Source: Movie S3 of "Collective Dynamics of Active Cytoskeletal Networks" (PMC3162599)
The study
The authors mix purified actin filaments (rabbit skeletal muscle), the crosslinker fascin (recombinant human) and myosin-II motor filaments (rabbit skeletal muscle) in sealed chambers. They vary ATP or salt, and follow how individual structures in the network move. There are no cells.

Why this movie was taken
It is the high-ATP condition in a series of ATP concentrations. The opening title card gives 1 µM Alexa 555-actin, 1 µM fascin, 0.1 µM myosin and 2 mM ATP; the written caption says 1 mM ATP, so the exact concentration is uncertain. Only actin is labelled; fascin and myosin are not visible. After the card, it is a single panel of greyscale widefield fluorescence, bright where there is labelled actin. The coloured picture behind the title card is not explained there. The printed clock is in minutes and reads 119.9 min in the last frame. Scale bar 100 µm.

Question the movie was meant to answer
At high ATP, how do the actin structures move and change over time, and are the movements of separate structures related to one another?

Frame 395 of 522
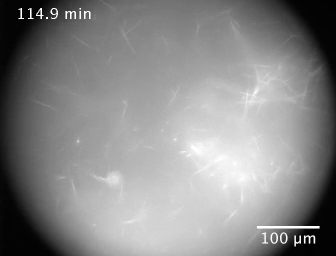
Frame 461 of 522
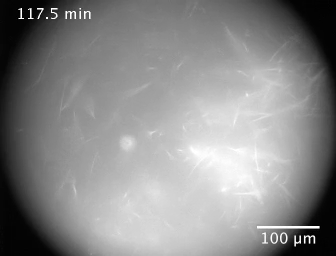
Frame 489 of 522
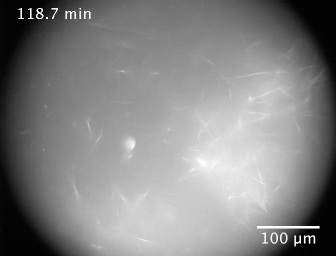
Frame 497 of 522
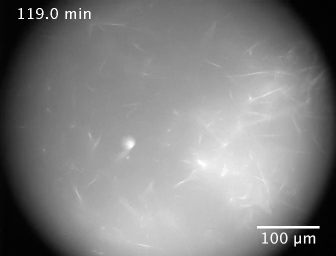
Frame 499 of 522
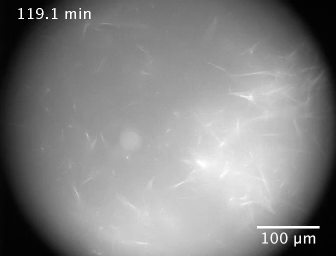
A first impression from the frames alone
A core bundle may be pulled out of the upper cluster into the mass along a brief end-to-end link. Seen: at 115.8 min a bright diagonal crosses the cluster. By 116.3 min its bright lower segment lies roughly 25 µm nearer the mass, and a slender steep bundle sits almost end to end below it, spanning the gap to the mass. By 116.9 min the diagonal is gone as a bright unit, a compact dot remains at the cluster, and a similar steep bundle lies about 25-30 µm deeper in the mass, where it stays beside a short side foot until about 118.1 min. The notes recorded only that the junction spread apart. Inference: motors may draw a bundle along its own axis out of one assembly and hand it to another, which would be material exchange between assemblies rather than merging. It would also give a local cause for the loss of the cluster's core. Identity across sampled frames is not proven.

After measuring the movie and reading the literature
Bundle beside a cluster appears in neighbouring mass
In one event, a thin actin bundle already lying blurred below a cluster came into focus, and its sharp part then appeared about 45 µm further into the neighbouring mass, but the cluster's bright diagonal bundle stayed behind and faded later, so it was not the piece pulled out.

First, what went against the proposal. If the cluster's bright diagonal had been pulled out and handed to the mass, it should vanish as the steep bundle arrives. It does not: it keeps normal contrast to frame 436, after the shift, and fades in place at 438-441. Nor is the steep bundle new: a blurred streak lies below the junction from about frame 408, several times wider but with most of the same integrated signal. It came into focus, one of the first reader's own refutation criteria. So, in the one event there is to count (1 of 1), the diagonal is not the transferred bundle, and its loss is not directly explained by this movement.

What is seen is still an event. Between 424 and 426 the cluster's lower junction rearranges in one acquisition step, well above the movie's 95th percentile for that region, while the upper left is unaffected. The diagonal's lower tip then advances about 14 µm toward the mass. From 429 to 433 the sharp part of the steep bundle shifts 40-47 µm toward and into the mass at nearly constant length, then stays parked. Thin signal appears where there had been none.

Whether the bundle itself slid is unresolved. The stretch it leaves first returns to its earlier blurred level and dims only later, as a tilt through the focal plane would produce. Its brightness pattern does not travel rigidly. A second end-finder failed, and the upper bundle meant as a still control moved about 5 px itself. The apparent speed, near 4 µm/s, far exceeds the paper's mean run velocities of 0.3-0.6 µm/s. Recoil, tilt or a change of identity between images could each contribute. One widefield depth at 3.6 s intervals cannot decide, and with only actin labelled neither attachment nor motor action was tested.

It does not generalise from these data. A crude search gives candidate lengthwise steps in S1 and S3 and none in ATP-free S2, but all three candidates inspected also showed segmentation or focus change.

The source paper states in general that at high ATP small structures are ruptured and material passes to large crosslinked ones; none of its figures, including S1 and S2, shows this event. A later paper from the group describes intact fascin bundles as building blocks that myosin rearranges. At best this is one unproven example of that known process. The core-extraction claim fails; transfer of a different, loosely attached bundle is possible but not shown.

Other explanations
(1) The diagonal core is pulled out and handed over (first reader): about 3%. For: it does disappear within about 20 s of the shift. Against: it outlasts the shift, and the steep bundle predates it.
(2) Tilt or depth change only, with the sharp part running along a bundle that stays put: about 25%. For: it came into focus at 426-427; the vacated stretch returns to its earlier blurred level; non-rigid brightness; high apparent speed. Against: no wide streak was detected ahead of the tip before 432, though bright flanks make that region's baseline negative; sharp length nearly constant.
(3) Stage-wide refocus, lamp or encoding: about 2%. Brightness steps of about 1% occur at 418, 421, 426, 438, 448 and 466, two of which bracket the event. Against: sharpness in the upper left does not change with them, and the shift falls between them.
(4) Two different bundles, one vanishing and one appearing: not excluded by 3.6 s sampling; included in the 70% as uncertainty of identity.

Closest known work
Nearest: PMC3162599 (source, opened in full): same sample; states in general that material passes from small to large crosslinked structures by motor transport and crosslink rupture. Left as new: at most one followed example of a single bundle, whose transfer is itself unproven. PMC3388086 (opened in passages): same group; intact fascin bundles are building blocks rearranged by myosin and extend the range of cluster fusion; fusion, not transfer of one bundle. PMC7846802 (opened in passages): bundles growing out of clusters on a membrane; with fascin no intra-bundle contraction; a different mechanism. PMC6615854 (abstract only): simulated bundle transformations. Reference 7 of the source paper was not found by the searches and not read.

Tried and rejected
Raw crop with gain saturated the mass; background-subtracted views used instead. A plain kymograph mixed in crossing bundles; an oriented filter and flank-subtracted profile were used. Template matching did not reproduce the shift, though a straight line fixes axial offset poorly. The second end-finder and the intended still control both failed as tests. Stage-wide refocus tested and rejected. The automated search for axial steps is noisy. Seven searches found no paper on single-bundle transfer between active actin clusters.

